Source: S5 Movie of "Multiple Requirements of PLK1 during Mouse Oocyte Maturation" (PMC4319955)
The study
The authors use acute small-molecule inhibition and live confocal imaging of mouse oocytes to ask what Polo-like kinase 1 (PLK1) does during meiosis, from release from prophase arrest onwards.

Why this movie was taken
To follow activity of the anaphase promoting complex (APC/C) with PLK1 and the spindle assembly checkpoint inhibited singly or together. Oocytes express securin-EGFP (green; an APC/C substrate, so loss of cytoplasmic signal reports APC/C activity) and H2B-mCherry (red; chromosomes). Four panels, one oocyte each: DMSO control (top left), 100 nM BI2536, a PLK1 inhibitor (top right), 1 µM reversine, an inhibitor of the checkpoint kinase MPS1 (bottom left), both drugs (bottom right). Frames are maximum-intensity z-projections; in this set-up the imaged subvolume was kept centred on the chromosomes. The clock gives hours after nuclear envelope breakdown (NEBD), from -0.3 to 10.0 h in 60 frames (roughly 10 min apart, calculated). Scale bar 10 µm according to the caption.

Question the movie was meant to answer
In each condition, does the securin-EGFP level change over time, when and how much, and what do the chromosomes do?

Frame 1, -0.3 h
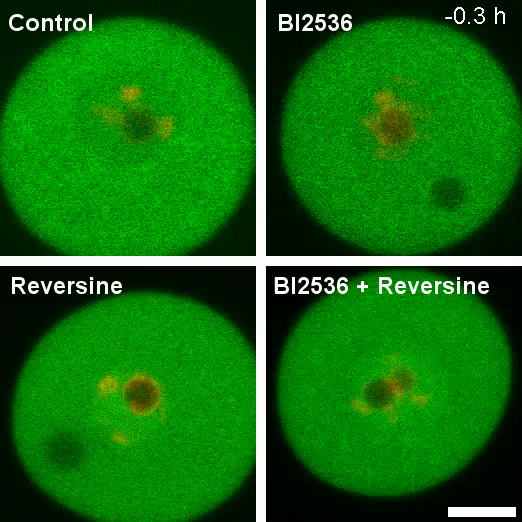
These are fully grown mouse oocytes leaving prophase arrest for meiosis I. CDK1–cyclin B drives nuclear envelope breakdown and condenses the paired homologues (bivalents), which a spindle then captures over several hours. Until attachment is adequate, MPS1-dependent checkpoint signalling restrains APC/C-Cdc20. Once released, the APC/C destroys securin and cyclin B, freeing separase to cut cohesin on the chromosome arms so that homologues part and a polar body forms.

PLK1 could act at several of these steps, including spindle building and APC/C activation. If BI2536 blocks securin loss only because faulty attachments keep the checkpoint on, reversine should restore it; if PLK1 is also needed for APC/C activity itself, reversine should not fully do so.

All four oocytes are still at the end of prophase. Securin-EGFP fills each cell, with no sign yet of APC/C-driven loss, although brightness cannot be compared safely between panels. H2B-mCherry marks patches of chromatin around a dark sphere, probably the nucleolus, which excludes securin; in the reversine oocyte the chromatin rings it. No individual bivalents are resolved. The separate dark bodies away from chromatin in the two single-drug oocytes are probably vacuoles or inclusions. No drug effect is evident yet.

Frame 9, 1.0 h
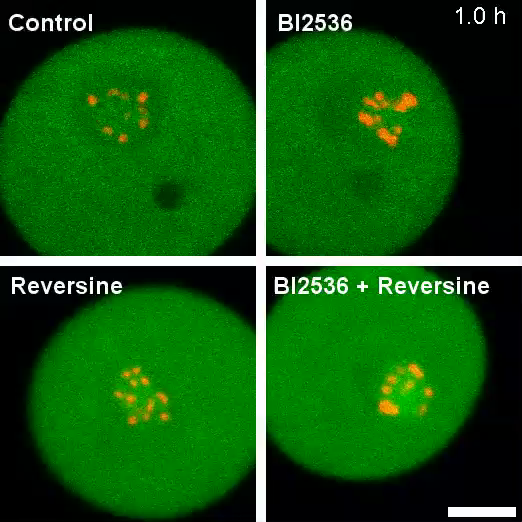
All four oocytes have entered prometaphase I. The nucleolar sphere vanishes around clock zero, as expected when CDK1 dismantles the nucleus, and the diffuse chromatin condenses into sharp H2B-mCherry bodies.

The control's bivalents are already individualised by about 0.5 h and lie in a loose ring at 1.0 h, although fewer than half of the expected 20 can be resolved, so the arrangement is only partly sampled. Such rings in other mouse oocytes form as bivalents move to the surface of a growing microtubule ball; microtubules are unlabelled here. Both BI2536-treated oocytes instead keep most chromosomes in one compact mass until about 0.5 h, then spread them by 1.0 h, still as coarse clumps with BI2536 alone. The reversine oocyte disperses its chromosomes sooner. PLK1 activity therefore probably speeds bivalent resolution or microtubule-driven spreading, independently of the checkpoint. One oocyte per condition is thin evidence, but BI2536-treated oocytes in other recordings from this study also keep a compact mass while controls resolve.

Cytoplasmic securin-EGFP dims modestly, most clearly in the control and BI2536 oocytes, but bleaching or shifting depth could explain this, and no anaphase is visible. Securin is enriched within the chromosome ring, most strongly with both drugs (about 30% above nearby cytoplasm) and more weakly with either drug alone, probably on the nascent spindle, where it accumulates in other mouse oocytes (PMC8358270).

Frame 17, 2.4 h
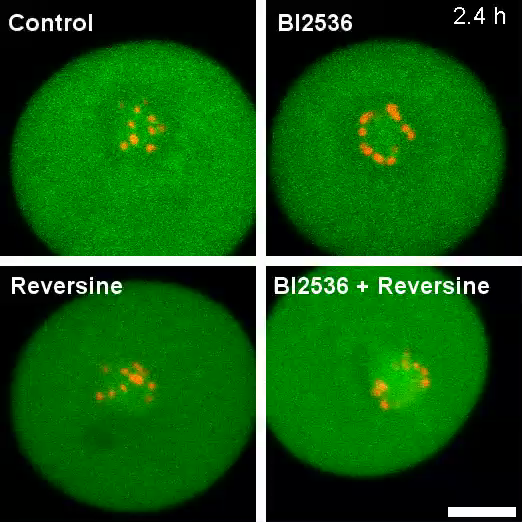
All four oocytes are still in prometaphase I, building spindles and sorting bivalents, and none shows anaphase. In the control, the bivalents hold a loose ring until about 1.9 h, then gather into a closer cluster, as expected when a microtubule ball begins to organise into a spindle. With BI2536 alone, the clumps resolve into separate bodies in an open ring by 1.9 h that is still there at 2.4 h. PLK1 inhibition therefore delays individualisation rather than preventing it, and probably leaves bivalents at the surface of a poorly polarised microtubule mass. With both drugs, chromosomes flank a persistent securin-rich zone; the two rows near 1.9 h are probably a ring seen edge-on, since an arc returns.

Control securin is now at least as bright as at 1.0 h, so its earlier dimming was not sustained destruction. The reversine oocyte looks slightly dimmer, perhaps early APC/C activity without the checkpoint, but the change is small. Neither BI2536-treated oocyte shows clear loss.

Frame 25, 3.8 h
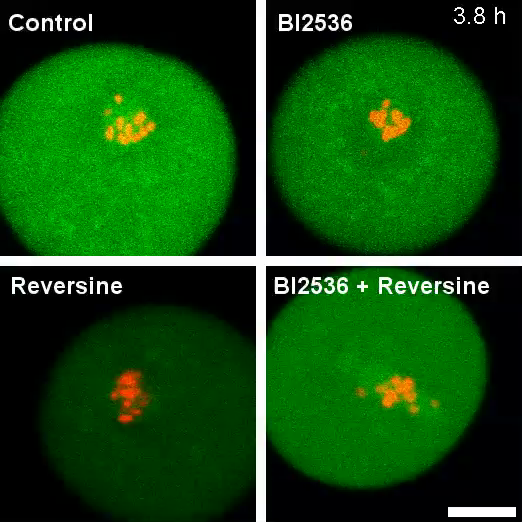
In the reversine oocyte, the APC/C is now clearly active. Securin-EGFP, already slipping by 2.4 h, falls steadily and by 3.8 h is a little under half its 1–2 h level, while H2B-mCherry stays strong and the other oocytes keep most of their securin, so bleaching or depth is an unlikely cause. This supports the earlier hint of early APC/C activity. The bivalents gather into a narrow, uneven band but have not parted; without MPS1, destruction starts before alignment is finished.

The control brightens slightly, suggesting that reporter synthesis outpaces destruction while the checkpoint holds. Its bivalents remain individual in a compact ring or band.

With BI2536 alone, the ring collapses abruptly between about 3.0 and 3.1 h into a clump with strays, while securin persists. In another BI2536-treated oocyte from this study with labelled microtubules, bivalents stay on a rounded microtubule mass until it elongates late into a bipolar spindle, then gather near its equator with strays left behind; the collapse here may likewise mark delayed bipolarisation. With both drugs, the chromosomes also clump, with outliers on opposite sides of the mass, perhaps near spindle poles, and securin is only about an eighth lower. Removing the checkpoint has therefore not yet restored rapid destruction, the first hint that APC/C activation itself needs PLK1, though a delay remains possible.

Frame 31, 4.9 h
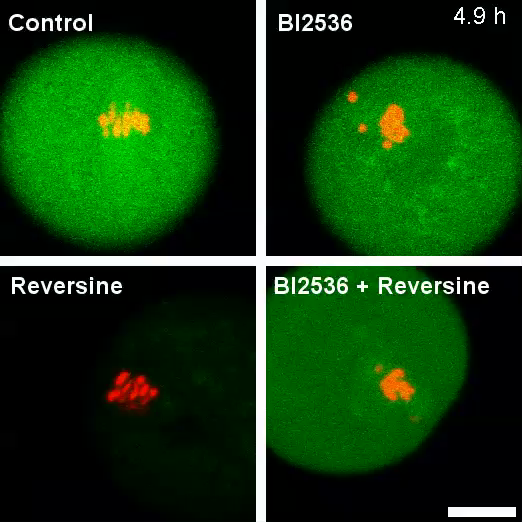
In the reversine oocyte, APC/C has removed about four-fifths of the securin-EGFP by 4.5 h and about 85% by 4.9 h, yet the homologues have not visibly parted. The bivalents instead elongate side by side, as if under spindle tension, and the whole band moves close to the cortex. Separase may still be restrained by remaining cyclin B–CDK1, which alone can hold separase inactive in other mouse oocytes (PMC12017502), or may simply need more time to cut arm cohesin.

The control assembles a metaphase-like plate of elongated bivalents from about 4.4 h, probably reflecting bi-orientation. Its securin stays high, so alignment has not yet triggered detectable net destruction.

With BI2536 alone, the clump shows a small central gap near 4.0 h, then becomes a mass with strays, one near the cortex by 4.9 h; chromosomes are therefore not stably held on a plate, and securin persists undiminished. With both drugs, the clump tightens and securin is now nearly 30% below its early level. Because BI2536 alone shows no such loss, checkpoint removal is probably allowing slow destruction. The widening gap from reversine alone still strengthens the case that PLK1 promotes APC/C activity beyond checkpoint silencing.

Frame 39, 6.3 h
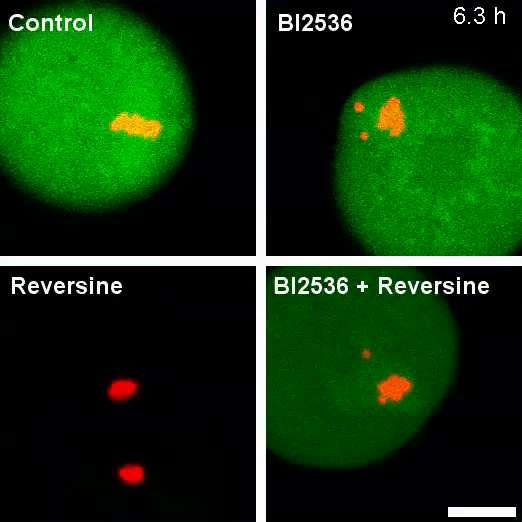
The reversine oocyte carries out anaphase I, showing that separase is active and has presumably cut arm cohesin. Its bivalents appear as separate dots at 5.2–5.6 h, probably a plate seen end-on. At 5.8–5.9 h their footprint shrinks to about that of one set, so the homologues may already be parting along the viewing axis, and by 6.1 h two chromosome masses lie far apart. Securin had fallen below a fifth of its early level about an hour before this compaction, so its loss did not trigger immediate separation; residual cyclin B–CDK1 may account for the lag. The cell outline is now too dim to judge polar body formation.

The control tightens its metaphase-like plate and moves it nearer the cortex, consistent with spindle migration. Securin is faintly enriched on both sides of the plate, probably on the spindle, and stays high overall.

Both BI2536-treated oocytes also bring their chromosome mass nearer the cortex, so PLK1 inhibition does not prevent this migration. With BI2536 alone, securin persists, stray chromosomes remain, and the cortex over them changes from round to a blunt shoulder, by an unknown mechanism. With both drugs, securin has dimmed to about half its early level without anaphase. Removing the checkpoint may therefore permit slow destruction, but not the rapid APC/C activity seen when PLK1 is uninhibited.

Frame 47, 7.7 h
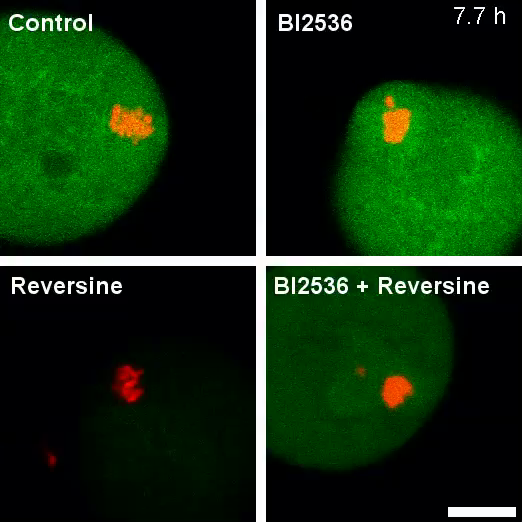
The reversine oocyte has completed meiosis I and moves towards meiosis II. One chromosome mass stays compact, while the other loosens into separate chromosomes by 7.0–7.2 h and regathers at the oocyte's edge by 7.7 h, probably on a forming second spindle. Securin-EGFP faintly returns in the cytoplasm, as expected if APC/C activity falls and synthesis resumes. This restored outline places the compact set outside the oocyte, so it is very likely in a polar body; its shrinkage may be partly exit from the imaged volume.

The control's plate reaches the cortex, and securin begins to fall from about 6.8 h and loses about a third by 7.7 h, probably because APC/C activity now exceeds synthesis. A depth shift may contribute slightly, since an inclusion enters view. The plate broadens by 7.7 h, but homologues have not separated.

With BI2536 alone, securin persists and the chromosomes compact, with at least one stray, while the cortical shoulder over them grows into a distinct bulge by 7.5–7.7 h. With both drugs, chromosomes also compact without a bulge, and the decline of securin slows, levelling at a little over two-fifths of its early level. Slow destruction without the checkpoint thus never becomes the rapid loss seen in the control, further supporting a checkpoint-independent PLK1 requirement.

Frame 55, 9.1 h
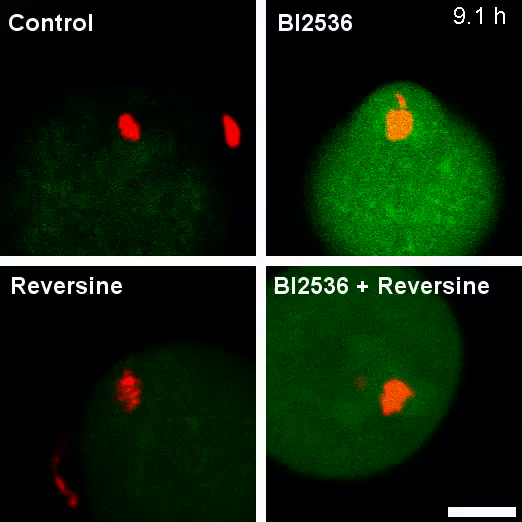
The control oocyte completes the transition its checkpoint had delayed: APC/C activity surges, separase presumably cuts arm cohesin, and the homologues part. Securin-EGFP falls most steeply between 8.2 and 8.4 h, when it nearly halves, and reaches about a sixth of its plateau by 8.6 h while the plate tightens. Between 8.4 and 8.6 h two chromosome sets separate, side by side near the cortex. By 8.9 h both are compact, one beyond the visible cytoplasm, probably in a polar body. Separation follows securin loss much sooner than with reversine alone, perhaps because the bivalents were already well aligned.

With BI2536 alone, securin persists and homologues stay together, yet the cortex keeps bulging over the chromosomes. In other mouse oocytes, chromatin near the cortex normally builds an actin cap, but PLK1 inhibition late in metaphase I prevents that cap (PMC9993042), so this protrusion without anaphase is not readily explained by it. With both drugs, securin holds nearly steady without anaphase, so disabling the checkpoint still does not replace PLK1.

The reversine oocyte slowly regains securin, to about a fifth of its early level, as its chromosomes form a band, probably a meiosis II plate. Its discarded set appears as a strand, so its earlier compactness was probably partial sampling.

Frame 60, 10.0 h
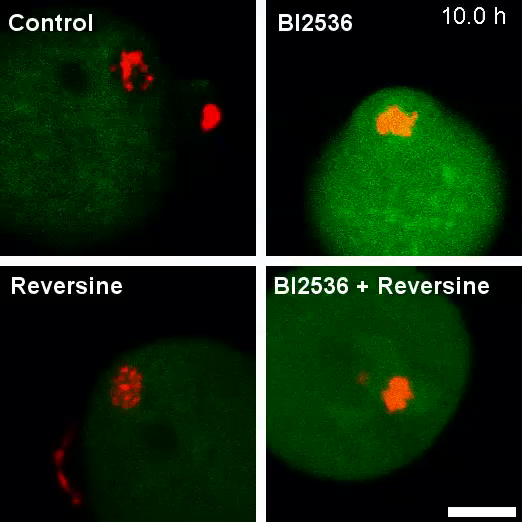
The control oocyte now leaves anaphase and heads into meiosis II. Its retained chromosomes stay compact until about 9.6 h, begin to open at 9.8 h and are a loose, irregular group by 10.0 h, probably as CDK1 activity recovers and a second spindle starts to form. Securin-EGFP faintly recovers, suggesting that APC/C activity has fallen, although the repositioned field may contribute. The discarded set remains compact. Loosening comes a little over an hour after separation, much as with reversine alone, so checkpoint loss advanced anaphase without obviously changing the steps that followed.

In the reversine oocyte, the band broadens into a disc of separate chromosomes, probably a meiosis II plate turning face-on, and securin remains present.

With BI2536 alone, the stray rejoins the mass beneath the persistent bulge, and securin stays near its early level. With both drugs, the chromosomes barely change and securin holds at about 45% of its early level. Neither reaches anaphase by 10.0 h, so in these single oocytes checkpoint inhibition permits partial securin loss but does not bypass the need for PLK1; later destruction remains possible.

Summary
Mouse oocytes leave prophase arrest, condense bivalents and build a spindle while MPS1-dependent checkpoint signalling restrains APC/C. Once released, APC/C destroys securin, freeing separase to let homologues part.

The control individualises its bivalents by about 0.5 h and forms a metaphase-like plate from about 4.4 h. It moves the plate to the cortex and loses securin-EGFP from about 6.8 h, most steeply at 8.2–8.4 h. Homologues separate at 8.4–8.6 h, and one set very likely enters a polar body.

With reversine, securin falls from about 2.4 h, before alignment is finished, to under half at 3.8 h and about a fifth at 4.5 h. Homologues may begin parting by 5.8 h, two sets are clear by 6.1 h, and a probable second spindle follows.

With BI2536, bivalents resolve late, form a ring until about 3.0 h, then collapse into a mass with strays; securin stays high. With both drugs, chromosomes also clump, and securin declines slowly to about 45% of its early level by about 7.5 h, then plateaus. Both masses approach the cortex, but neither BI2536-treated oocyte reaches anaphase by 10.0 h.

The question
The movie answers this clearly for these four oocytes, but only partly in general, with one oocyte per condition. Control securin is high at 4.9 h, falls late and returns faintly by 10.0 h, when the homologues are apart. With reversine it is about 14% of its early level at 4.9 h, hours early, and two sets are visible at 7.7 h. With BI2536 it stays near its early level throughout without anaphase. With both drugs it is about 70% at 4.9 h and 45% at 10.0 h, without anaphase. Because BI2536 alone shows no such loss, bleaching is unlikely to explain all of it. Checkpoint inhibition therefore partly rescues destruction, but slowly and incompletely, suggesting PLK1 also promotes APC/C activity. Another recording from this study agrees: when BI2536 is added at metaphase, securin falls by only about 40% over 5 h, against nearly 80% in 2 h in the control.

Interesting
1. With BI2536, the cortex bulges over unseparated chromosomes (7.7 and 10.0 h) while securin stays high; with both drugs, the chromosomes lie a little deeper and no bulge forms. The bulge is clear, its mechanism unknown. It is unexpected, because PLK1 inhibition late in metaphase I prevents the actin cap and polar body in other mouse oocytes (PMC9993042), though timing and dose differ. Test by imaging F-actin, myosin and microtubules in many BI2536-treated oocytes, and by blocking Ran-GTP signalling.

2. With reversine, separation follows the fall of securin to a quarter of its early level by over an hour; in the control it follows a comparable loss almost immediately. Residual cyclin B–CDK1, which can restrain separase without securin (PMC12017502), immature attachments or slow cohesin cleavage could explain this. The lag is clear in this oocyte, its cause uncertain. Test by imaging cyclin B1 and a separase sensor together in many oocytes, including after later reversine addition.

3. Both BI2536-treated oocytes keep their chromosomes massed until about 0.5 h, then spread them. PLK1 may speed bivalent resolution, or the microtubule forces that disperse bivalents. Confidence is fairly good, since BI2536-treated oocytes in other recordings of this study behave alike, one showing the mass beside a growing microtubule ball before bivalents spread over it. Test by tracking chromosomes with labelled microtubules and condensin, and with nocodazole to separate the two explanations.

